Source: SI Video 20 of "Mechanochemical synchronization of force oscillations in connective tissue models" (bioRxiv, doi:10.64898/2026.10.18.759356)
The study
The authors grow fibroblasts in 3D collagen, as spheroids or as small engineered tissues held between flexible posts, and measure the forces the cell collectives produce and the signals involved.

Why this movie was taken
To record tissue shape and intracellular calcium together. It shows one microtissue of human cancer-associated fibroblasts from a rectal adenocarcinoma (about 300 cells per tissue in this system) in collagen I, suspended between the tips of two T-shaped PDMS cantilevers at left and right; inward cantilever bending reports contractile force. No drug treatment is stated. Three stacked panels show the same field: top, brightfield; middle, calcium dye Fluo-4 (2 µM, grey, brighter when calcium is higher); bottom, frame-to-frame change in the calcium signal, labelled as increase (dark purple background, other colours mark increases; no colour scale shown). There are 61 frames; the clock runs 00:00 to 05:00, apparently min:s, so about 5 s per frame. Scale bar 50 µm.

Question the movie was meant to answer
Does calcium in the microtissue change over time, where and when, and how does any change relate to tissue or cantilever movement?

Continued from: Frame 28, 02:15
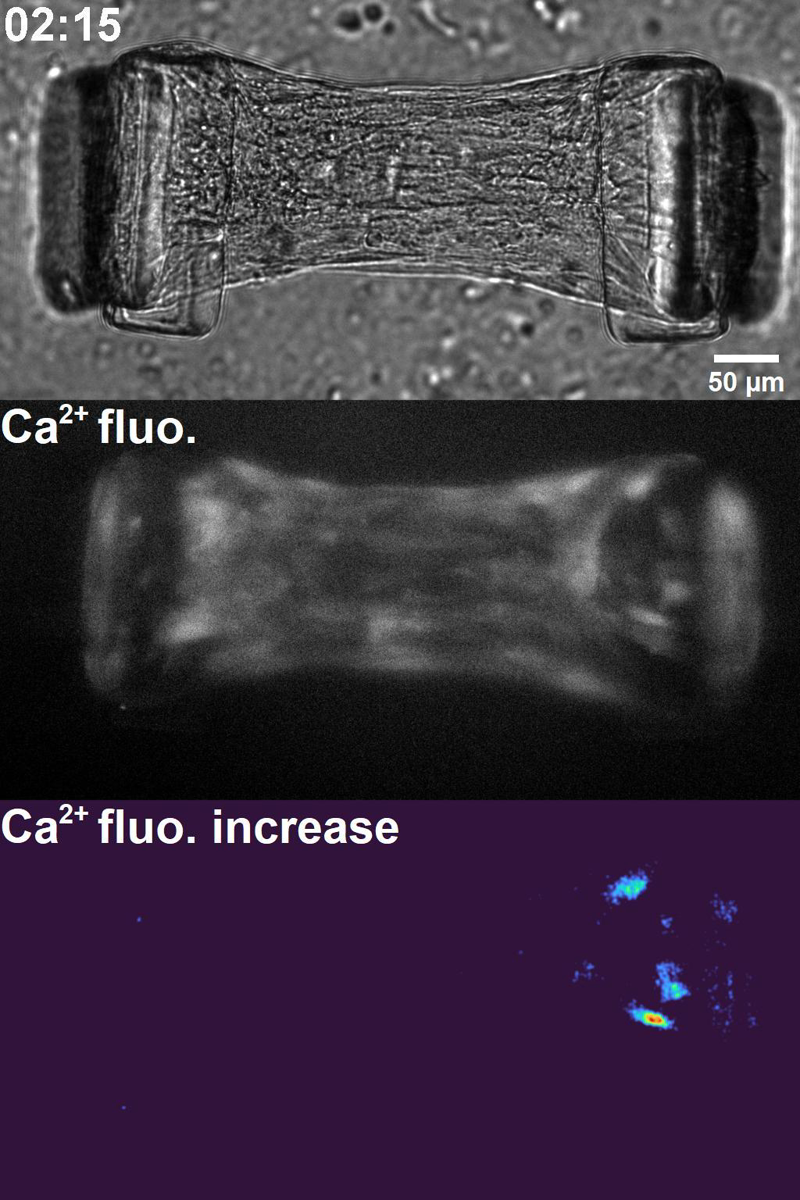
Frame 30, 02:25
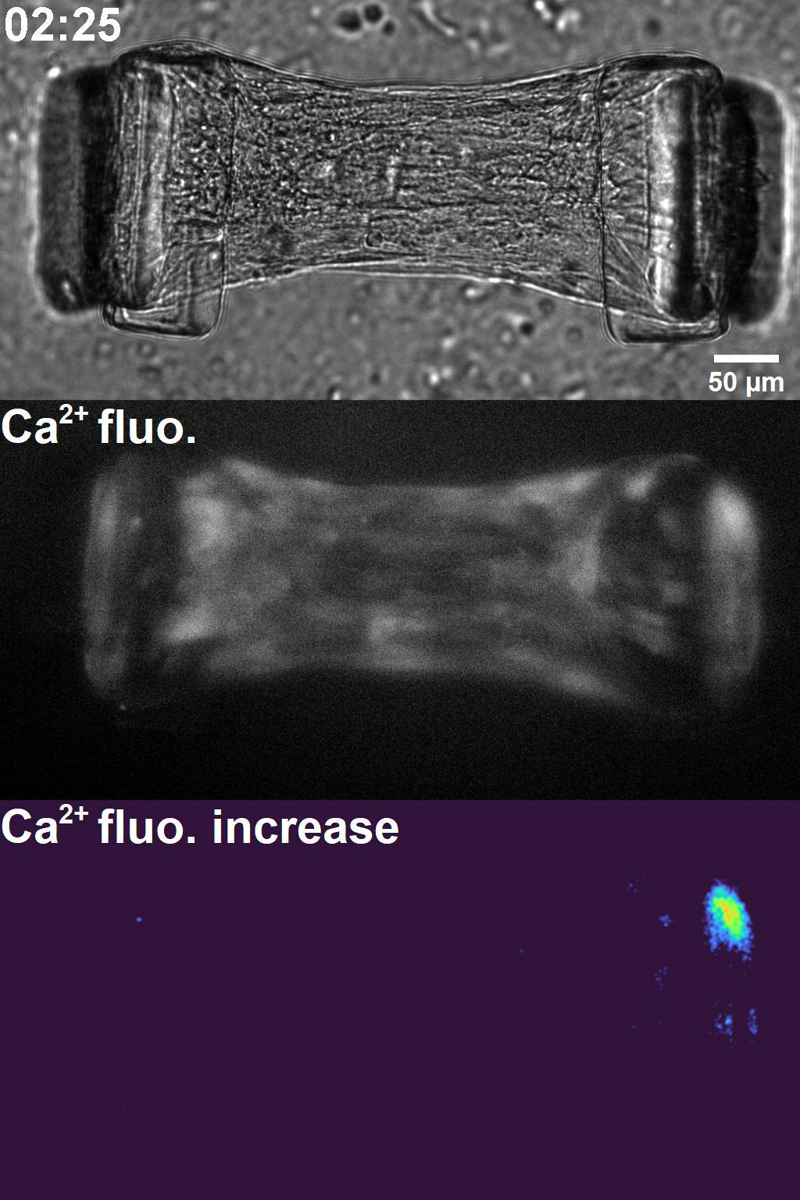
Calcium firing passes to cells wrapped around the outer side of the far post, while those between the post and mid-tissue fall quiet. Behind the post, toward the first free edge, the faint rise I thought too weak to assign at 02:15 was probably the start of this event: it strengthens at 02:20, and by 02:25 forms an oval about 55 µm long as Fluo-4 brightens beneath it. This build-up over about 10 s, in place, suggests gradual release or channel entry accelerating past a threshold, in one fibroblast or a small group; the post may blur its outline.

The compact cell's Fluo-4 dims and its signal disappears, consistent with pumps clearing calcium. A small focus about 50 µm inward of the new site peaks at 02:20, which would suit an outward relay by ATP or gap junctions, but both sites were already rising at 02:15, so parallel firing is equally possible. Even so, the site continues the tissue-wide advance past the far post.

The posts reach their closest approach, about 3.1 µm nearer than at the start, at 02:20–02:25. This comes some 35–40 s after calcium summed over the tissue was highest, at 01:45.

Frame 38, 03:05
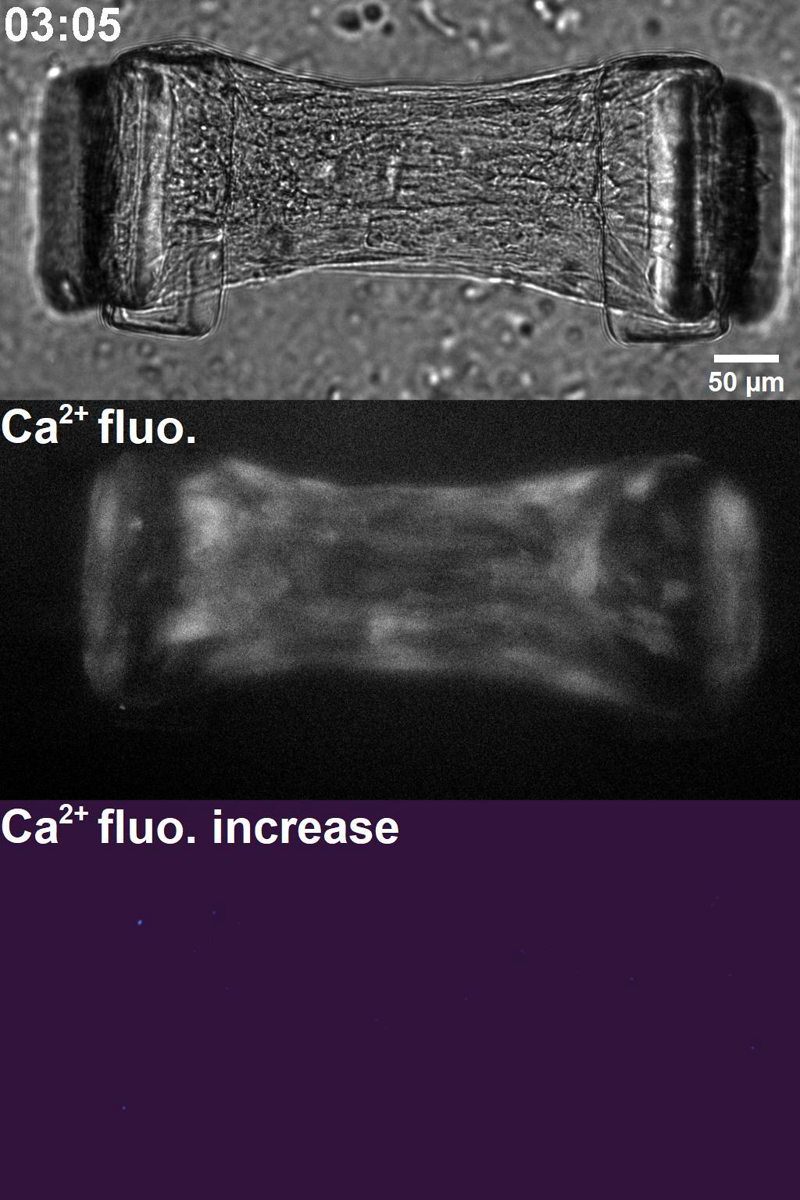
The cells behind the far post complete one of the longest pulses in the movie, the tissue begins to relax, and by 03:00 the increase map is quiet everywhere. Calcium behind the post climbs further by 02:30, and Fluo-4 holds a plateau until about 02:50, unlike the brief edge-cell pulses, so channel entry or repeated store release probably offset pumping for about 20 s.

From 02:40 a weaker rise extends along the post toward the opposite edge, and between 02:45 and 02:50 its maximum shifts about 35 µm that way. This suits slow spread through one cell wrapped around the post, or recruitment of a neighbour. It then stops, and by 03:05 Fluo-4 has faded most of the way, consistent with pumps clearing calcium.

No other cells take over. The activity has run out at the end of the strap, as a wave would when no unfired cells lie ahead and those behind are still recovering.

From 02:30 the posts spread apart again, regaining about 0.6 of the 3.1 µm by 03:05. Relaxation starts while these last cells still hold high calcium, so their pull does not offset the loss elsewhere; they lie beyond the span that pulls the posts together.

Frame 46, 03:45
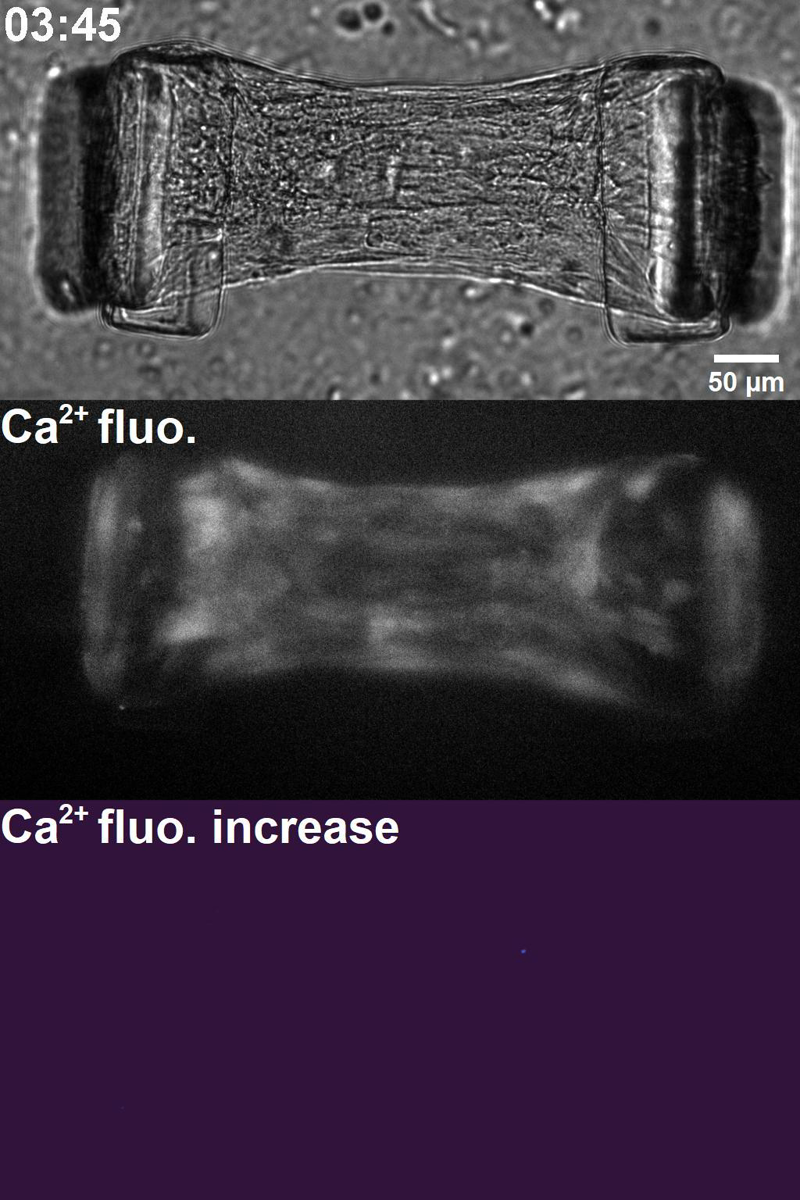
The tissue relaxes steadily through calcium silence: no cell fires visibly through 03:45, and the posts spread apart by a further 0.8 µm or so. The increase map shows only isolated specks too small to be cells. Behind the far post, Fluo-4 dims a little further, probably as pumps finish clearing the long pulse. Bright patches beside the first post and in mid-tissue persist, so they more likely reflect dye loading, thickness or steady resting calcium than pulses.

This lull of about 45 s is informative. Some site was almost always active before 03:00, so hundreds of cells firing independently at a constant rate would be unlikely to fall silent together. Recovery of stores and IP3 receptors after a wave has passed would silence them, as would declining ATP or another diffusible signal.

At 03:45 a little over half of the peak shortening remains. The recoil is slow, about 0.02 µm/s, roughly half the fastest closing rate. Myosin light chains are probably being dephosphorylated while Rho/ROCK signalling and remodelled collagen hold the underlying tension; in myofibroblasts, Rho-driven isometric contraction and calcium-driven pulses act as separate modes (PMC3653915). The steady glide without calcium shows that shape follows recent, not present, activity.

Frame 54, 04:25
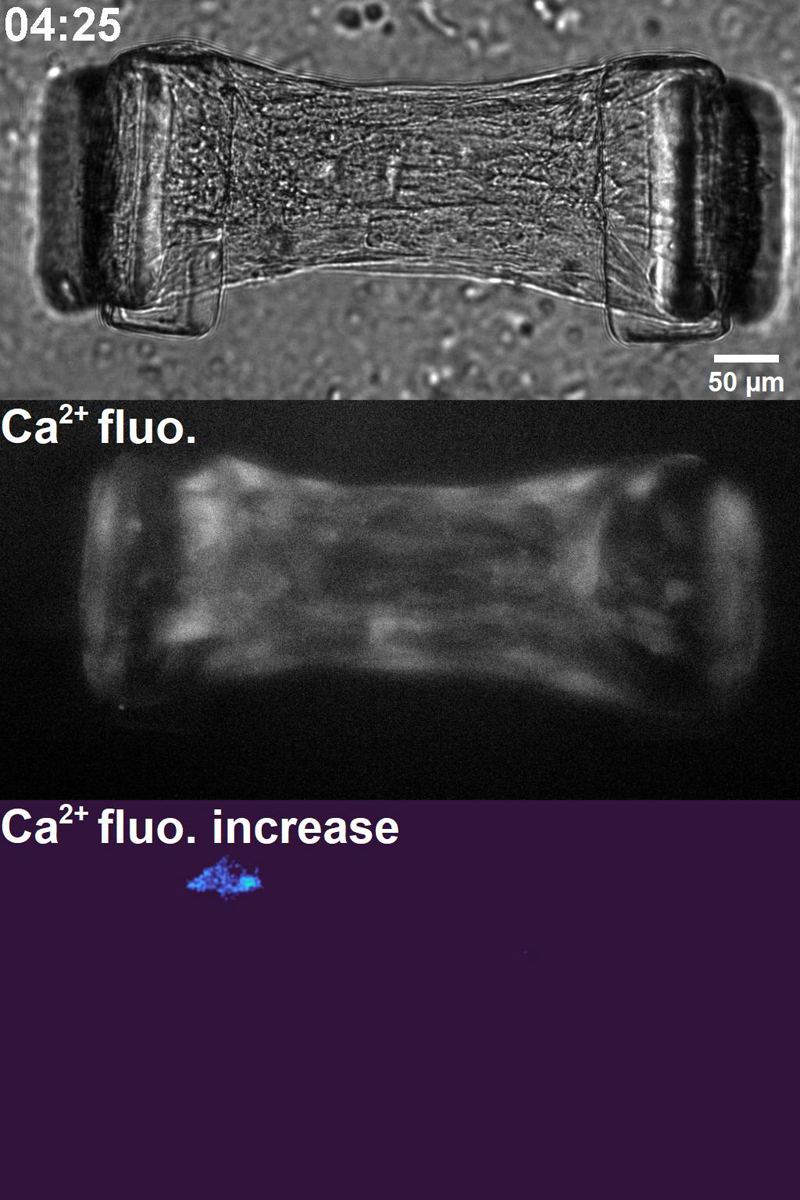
Calcium silence ends after about 70 s, as one site at the first free edge beside the first post fires while the rest of the tissue stays quiet. The map shows no cell-sized rise at 04:10, but by 04:20 an axis-aligned patch about 60 µm long is above rest, and Fluo-4 brightens modestly along that edge. By 04:25 the patch has widened slightly, with its highest part still at the end toward mid-tissue. Fluo-4 there had been creeping up for tens of seconds, which could be a slow approach to firing threshold, although changing tissue position could contribute. One elongated fibroblast, or two neighbours starting together, would fit.

This is the region where activity began at 00:05. Refiring about four minutes later suggests that its stores and IP3 receptors have recovered, and perhaps that these cells are unusually excitable, though two events cannot establish a rhythm. No other firing precedes it, so a spontaneous start is more likely than a relay.

The pulse begins while the tissue is still relaxing: the posts have regained about 2.1 of the 3.1 µm. Gradual lengthening could have influenced these cells through their adhesions, but no sudden stretch precedes the rise.

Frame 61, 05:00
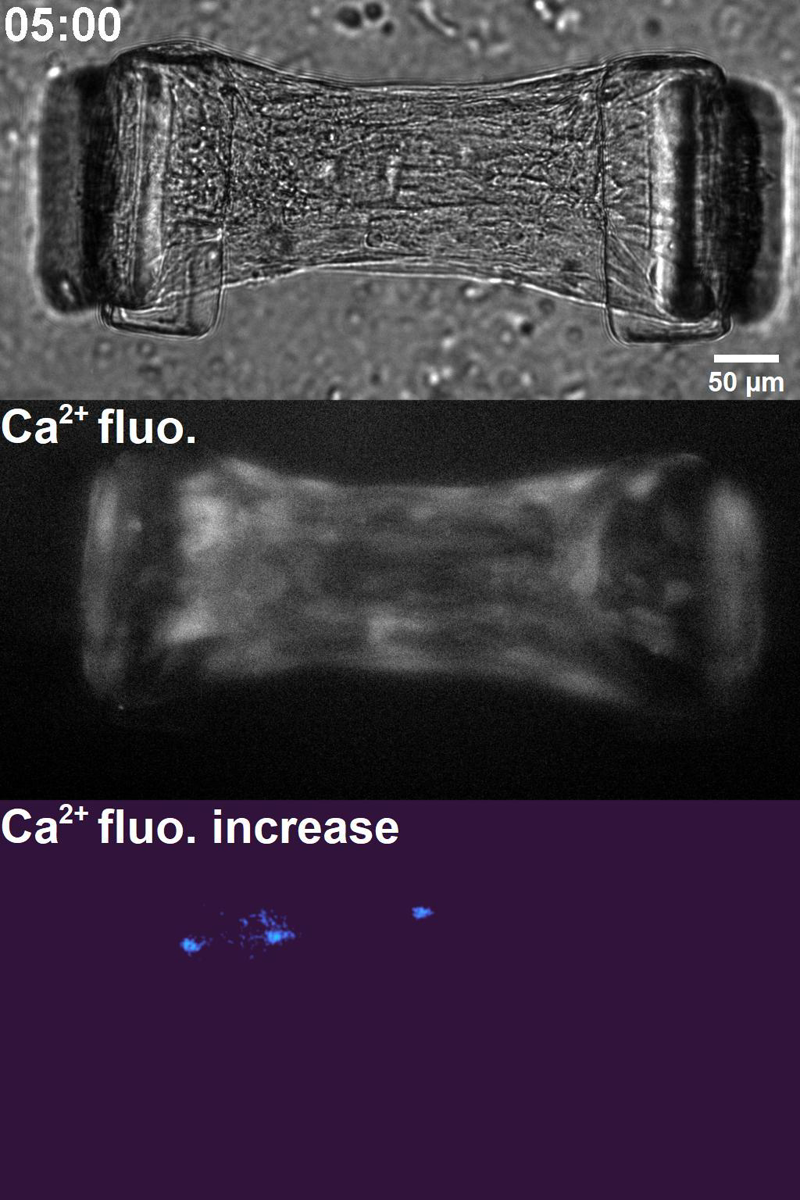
The edge region beside the first post completes a second strong calcium pulse, then weaker firing starts deeper in the tissue and relaxation comes to a halt. By 04:30 the highest calcium has switched about 45 µm to the end nearer the post, so the fixed initiation zone that 04:25 might suggest does not hold. The mid-tissue end is almost down by 04:40, while the post end stays high until about 04:50 and Fluo-4 then fades, suggesting two cells, or two parts of one, with different release or entry durations.

Separate weak rises appear inward from 04:50 and reach toward mid-tissue at 05:00. Two of them occupy the same spots as the deeper rises of 00:25 and 00:35–00:40, the second again about 25 s after the edge peak. Re-use of sites in the same order makes functional coupling by gap junctions or ATP more plausible, though no continuous front is visible.

The posts stop spreading from about 04:45, with some 0.7 µm of shortening left, and tissue beside the first post begins to shorten again. As in the first episode, renewed pull follows the edge pulse by some 15–30 s. That pairing suggests calcium drives contraction, but two episodes without inhibitors cannot prove it.

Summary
The fibroblasts and their collagen form a tensed strap between two posts. Calcium rises in individual cells or small groups, in a sequence that crosses the whole strap, and the strap then shortens and relaxes.

Activity began at one free edge beside the first post at 00:05, though cells behind that post were probably already ending a pulse. It reached mid-tissue by 00:40–01:10, the half near the far post by 01:25–01:45, that post's anchorage at 02:05–02:15 and cells behind it at 02:25–02:50. The tissue was quiet from 03:00 until the first site fired again at about 04:20, with weaker rises deeper in by 05:00.

The posts moved too little to notice by eye but measurably. From about 00:20 they drew together, fastest near 01:10, to about 3.1 µm (1% of the free span) at 02:20–02:25. They then spread apart, stopping near 04:45 with about 0.7 µm of shortening left.

Single pulses lasted about 5–35 s. Store release followed by pumping is the likely cause, but nothing here separates it from channel entry.

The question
Largely answered for timing. Calcium changes in episodes: the map at 01:10, 01:45 and 02:15 shows cell-sized sites in successive regions, and it is empty from 03:00 to about 04:10. The map follows Fluo-4 above each spot's usual level, not the change between successive frames, so a lasting signal means calcium still raised.

Movement follows calcium. The gap between posts is steady to 00:15, starts closing 15–20 s after the first rise, and is smallest 35–40 s after tissue-wide calcium peaks at 01:45. Local shortening also travels: beside the first post it begins by 00:25, and near the far post, which is first slightly stretched, from about 01:30. Locally, the shortening rate follows calcium by about 0–15 s. During silence the tissue relaxes at about 0.02 µm/s, and relaxation stops after the second edge pulse.

This order fits calcium-triggered myosin pull, with Rho/ROCK probably carrying the resting tension. Without calcium or myosin inhibition, cause is not shown, and the post stiffness needed to convert bending to force is not given.

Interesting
1. The zone of activity travels from the first post to behind the far post, roughly 420 µm in 145 s, at about 3 µm/s, and calcium near single sites jumps faster (about 9–13 µm/s). Quick spread within a cell and a wait before the next fires would explain both. Gap-junction-dependent waves in the organ of Corti travel at 1–3 µm/s, while ATP-mediated ones average about 7 µm/s (PMC12153901). I am confident of the order, not of the route; gap-junction blockers or apyrase would test it.

2. Tissue near the far post is slightly stretched before its own calcium rises, then shortens. Contraction beside the first post could help trigger the next cells through stretch-activated channels, since strain sets off calcium oscillations in gingival fibroblasts (PMC3653915). The stretch is only about 0.2%, so it may be just passive. Blocking myosin while imaging calcium, or stretching the tissue through one post, would test it.

3. The edge site refires about 4.4 min after its first peak, and two deeper sites follow in the same order, one again about 25 s after the edge peak. This suggests an excitable starting region and a preferred route. Confidence is moderate for the repeated sites and low for a rhythm, with only two events. Longer recordings, and ablating the edge cells, would test it.

